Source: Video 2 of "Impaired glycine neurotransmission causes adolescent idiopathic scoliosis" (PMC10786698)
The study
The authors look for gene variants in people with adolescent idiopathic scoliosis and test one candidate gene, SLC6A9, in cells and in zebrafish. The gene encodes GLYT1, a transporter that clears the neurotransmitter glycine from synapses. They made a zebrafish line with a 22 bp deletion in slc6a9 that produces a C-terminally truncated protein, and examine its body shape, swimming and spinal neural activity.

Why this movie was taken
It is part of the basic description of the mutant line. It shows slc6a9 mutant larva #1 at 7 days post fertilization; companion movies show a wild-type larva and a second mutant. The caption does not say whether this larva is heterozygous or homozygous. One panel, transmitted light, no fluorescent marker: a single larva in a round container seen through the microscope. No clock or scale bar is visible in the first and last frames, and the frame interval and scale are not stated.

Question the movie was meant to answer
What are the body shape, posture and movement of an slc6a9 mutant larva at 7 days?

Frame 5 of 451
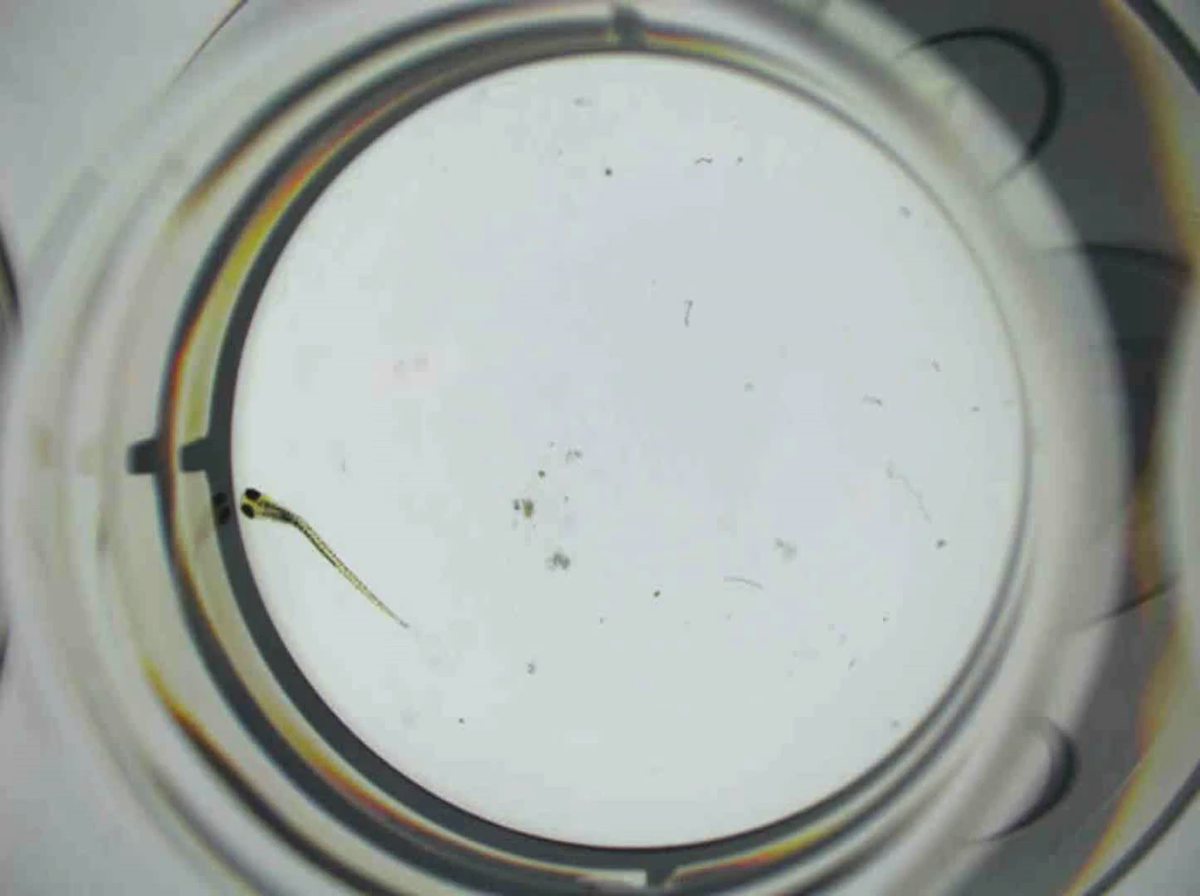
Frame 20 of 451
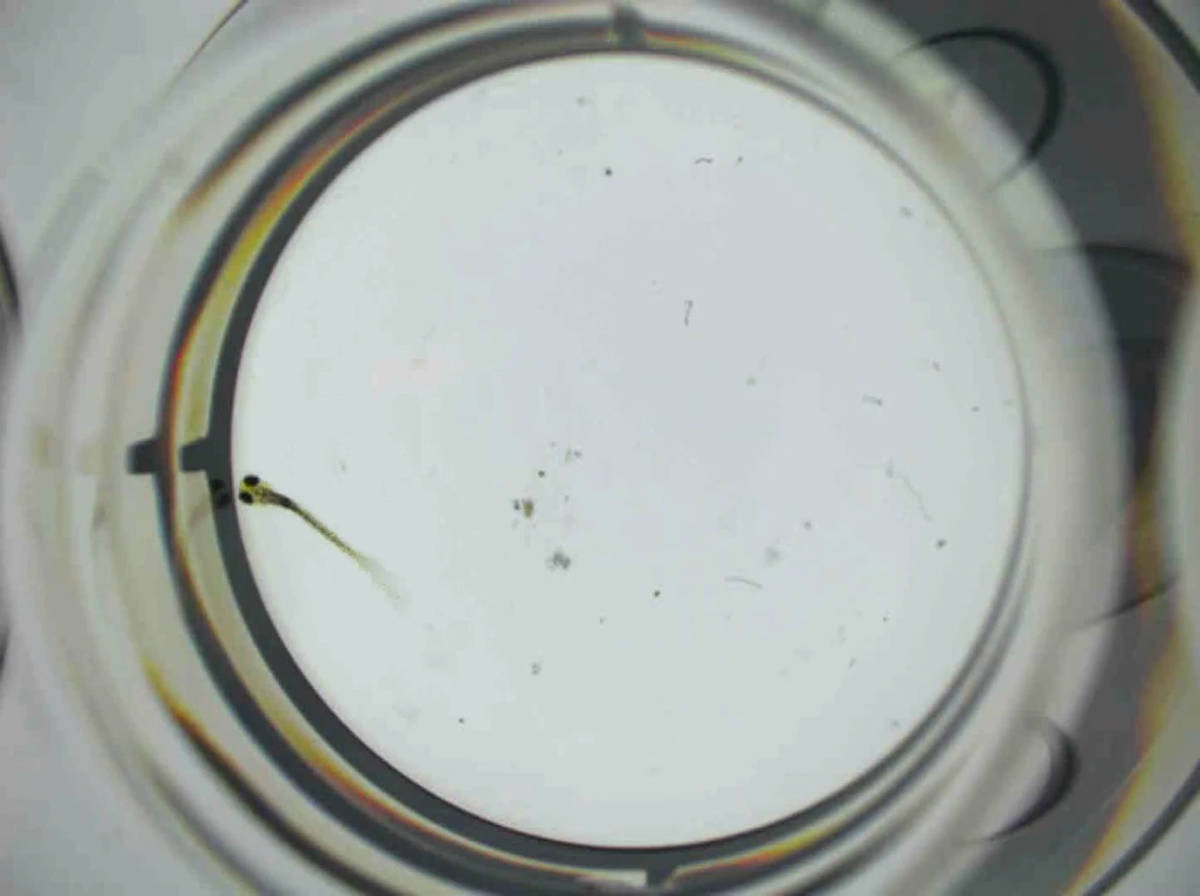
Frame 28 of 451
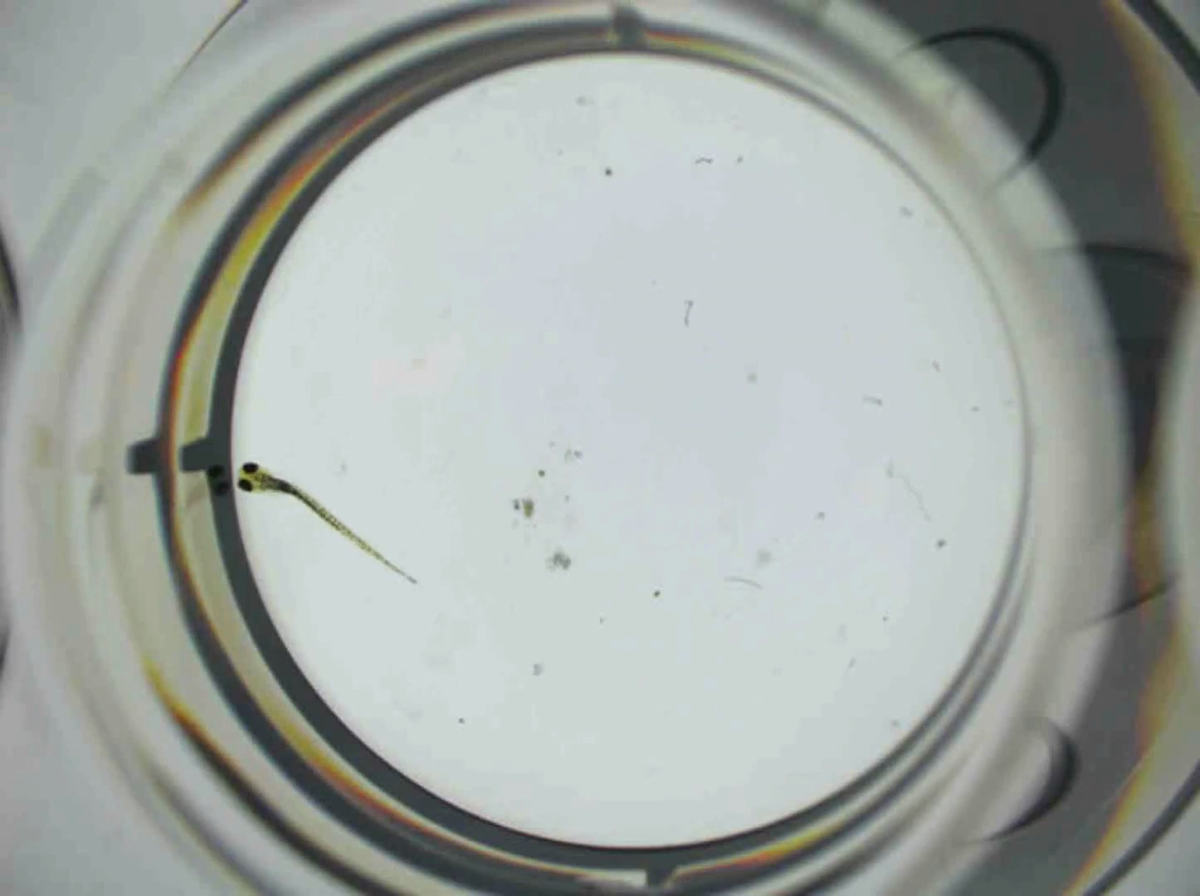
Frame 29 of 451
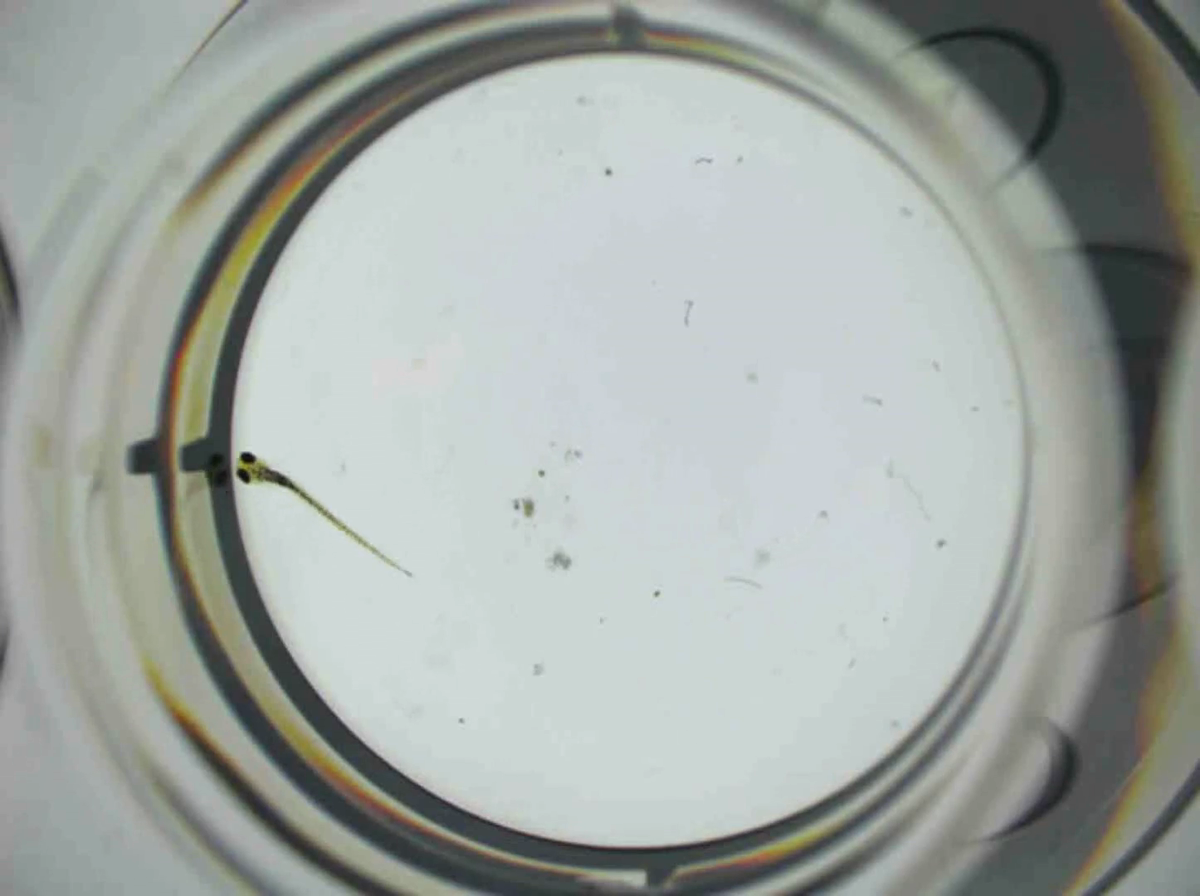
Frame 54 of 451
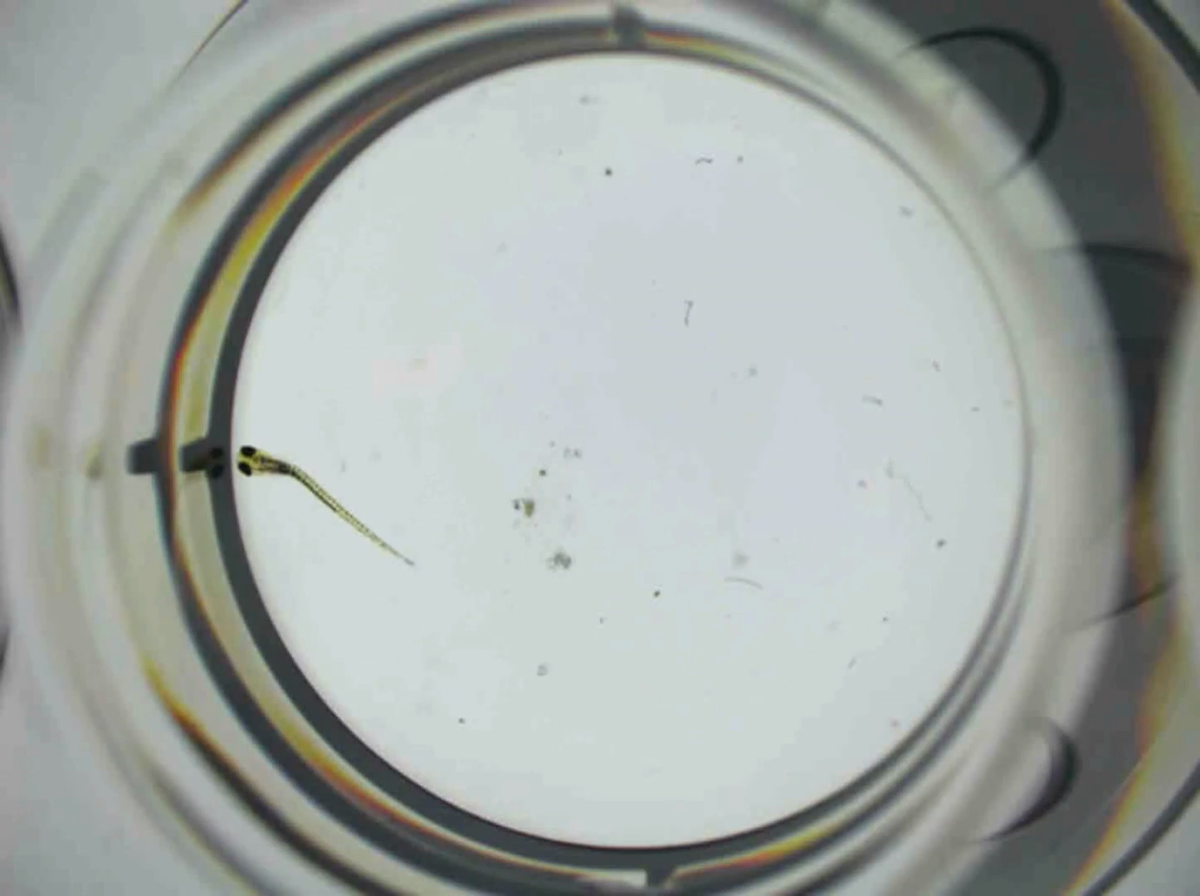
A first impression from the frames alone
All net turning goes one way, toward the concave side of the resting bend. Seen in frames: the trunk-tail axis rotates by very roughly 145-150 degrees over the movie, judged by eye from the sheets. It turns the same way in every sampled interval: during the beat clusters (93-124, 157-169, 301-323), in the slow creeps between them, and along the wall. That is also the way the head is bent relative to the trunk. The larva turns through and past the line perpendicular to the wall. A body pushing head-on against a wall should tend to be deflected back to the side it started on, so the early part of the turn is hard to credit to wall guidance alone. Inference: posture and turning may share one left-right bias in motor drive or body shape, linking the bend to behaviour. The notes treat the turns and the bend mostly separately. The bent head could also act as a passive rudder, and after about frame 314 the wall itself guides the turn.

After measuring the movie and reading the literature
Bent mutant pivots one way at the wall
One bent zebrafish larva, nose against the wall, swung about 147 degrees toward the inside of its bend, but the only other mutant filmed turned about equally in both directions and a straight wild-type fish also circled one way for long stretches, so these movies do not show that the bend sets the turning direction.

First, what is missing. No movie shows a bent mutant turning far from a wall, no muscle activity or force was recorded, and only two mutants were filmed. The one available test of a link between bend and turning, mutant 2, came out against it.

In mutant 1 the first reader's description is right. The head is bent about 21 degrees to one side of the trunk, the snout is at the wall, and the trunk rotates 147 degrees toward the concave side. Twenty-eight of thirty 15-frame windows go that way, as do all twenty single-frame steps above 2 degrees. This is one fish at one wall contact, so these are not independent events. The trunk passes the perpendicular to the wall near frame 170, so simple deflection of the trunk line does not explain the first 45 degrees. The bent head crosses earlier, near frames 125-140. Camera drift is excluded.

Mutant 2 is bent the other way (median -15 degrees), yet turns 376 degrees one way and 382 the other. Much of that is wall following. Of three clear turns relative to the wall, two go to its resting concave side (frames 32-33 and 91-98). The third (frames 288-296) goes against it and through the wall normal. A clear bend preceded only the second. The straight wild-type circled one way for roughly 2.5 circuits before a temporary reversal (rough tracking). One-way turning in a small dish needs no bend.

The simplest account of mutant 1 is mechanical. The eyes lie about 13 pixels to the concave side of the trunk line, so thrust past a held snout would give the observed sign. That is inference. Slow creep between beats is unexplained, and sidedness of tail beats could not be measured at this frame rate.

Mutant 2's bend nearly disappears in motion and re-forms at rest, so it is not a rigid deformity. The paper already proposes unequal muscle activity and says the fish are curved 'most of time', citing these videos. Its figures plot curvature size and swimming distance, not turn direction.

The nearest paper opened describes curved, circling manganese-treated larvae; normal larvae make same-side turn streaks, and that study excluded turns near walls. What is left as new is one wall-held larva. A vestibular righting bend is a speculative alternative: a dark trunk line lies on the concave edge in six of six enlarged frames of mutant 1, but roll was not measured. Many larvae of known bend side in a large arena would decide.

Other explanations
1. Ordinary turn streaks or wall following, independent of the bend (about 25%).
For: the straight wild-type covered roughly 2.5 circuits one way before a temporary reversal near frames 240-275 (rough tracker, 6 jumps above 60 deg). Same-side turn streaks are published.
Against: does not by itself explain slow pivoting through the perpendicular.

2. Shared left-right motor bias sets both bend and turning (about 15%).
For: signs agree in mutant 1. The paper reports one-sided spinal activity at 24 hpf. Mutant 2's bend shrinks in motion (-8 moving, -18 resting) and re-forms over about frames 33-42, so it is not rigid.
Against: mutant 2 nets -6 deg, with about +95 deg in one frame (288 to 289) and about +40 more to frame 296, opposite to its resting bend. Its bend was small just before that turn (about -1 to -12), so this counts less than a turn from the full bend. Its resting trunk creep in frames 46-88 and 305-388 (+0.03 to +0.07 deg/frame) is also opposite to its bend, although its head is nearly still, so the bend may be deepening.

3. Sustained vestibular righting bend as the main cause (about 5%; see novel_case).

4. Drift, flow or tracking artefact (about 5%): camera drift excluded; flow measured only for central debris, not next to the larva.

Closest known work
Nearest: PMC4213728 (opened, passages). Manganese-treated larvae have curved spines and circle, with circling attributed to long motor bursts and long tail bends. Same: curvature with biased swimming. Differs: toxin, sideways floating, mechanosensory loss. Left as new: only the per-frame match of turn side to bend side in one wall-held slc6a9 mutant.
PMC4841782 (opened, passages): normal larvae chain same-side turns; turns within 1 cm of the wall were excluded. This arena is probably too small to meet that margin (inferred; no scale bar).
PMC7862283 (opened, passages): glyt1-/- larvae at 5 dpf have normal bouts at lower frequency; no lateral bend or turn bias found in those passages.
PMC10006170 (opened, passages): roll-tilted larvae bend near the swim bladder toward the ear-up side. Same site of bend; genotype and persistence differ.
PMC8685292 (abstract only): individual larvae keep a left or right loop bias.

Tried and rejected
Camera drift: rim and fixed specks still. Bulk flow: central debris moves about 0.007 px/frame against roughly 0.2 px/frame or more at the tail tip during creep (inferred from creep angle); flow beside the larva was not measured.
Side of tail beats: mid-tail angle stayed within about 4 deg of the trunk in the beat clusters, but the same measure read about 1 deg at frame 20, where tail blur is plainly visible. It fails its own positive control, so it says nothing about unequal beats.
Bend deepening during turns: not so; the bend is smaller in moving frames in both mutants.
Wild-type: head tracking at the wall too noisy for bend or trunk heading; only approximate polar position used.
Mutant 2: frames 39-43 and about 276-286 have eye or blur errors in head angle.
A first tracking run gave no output and was replaced.

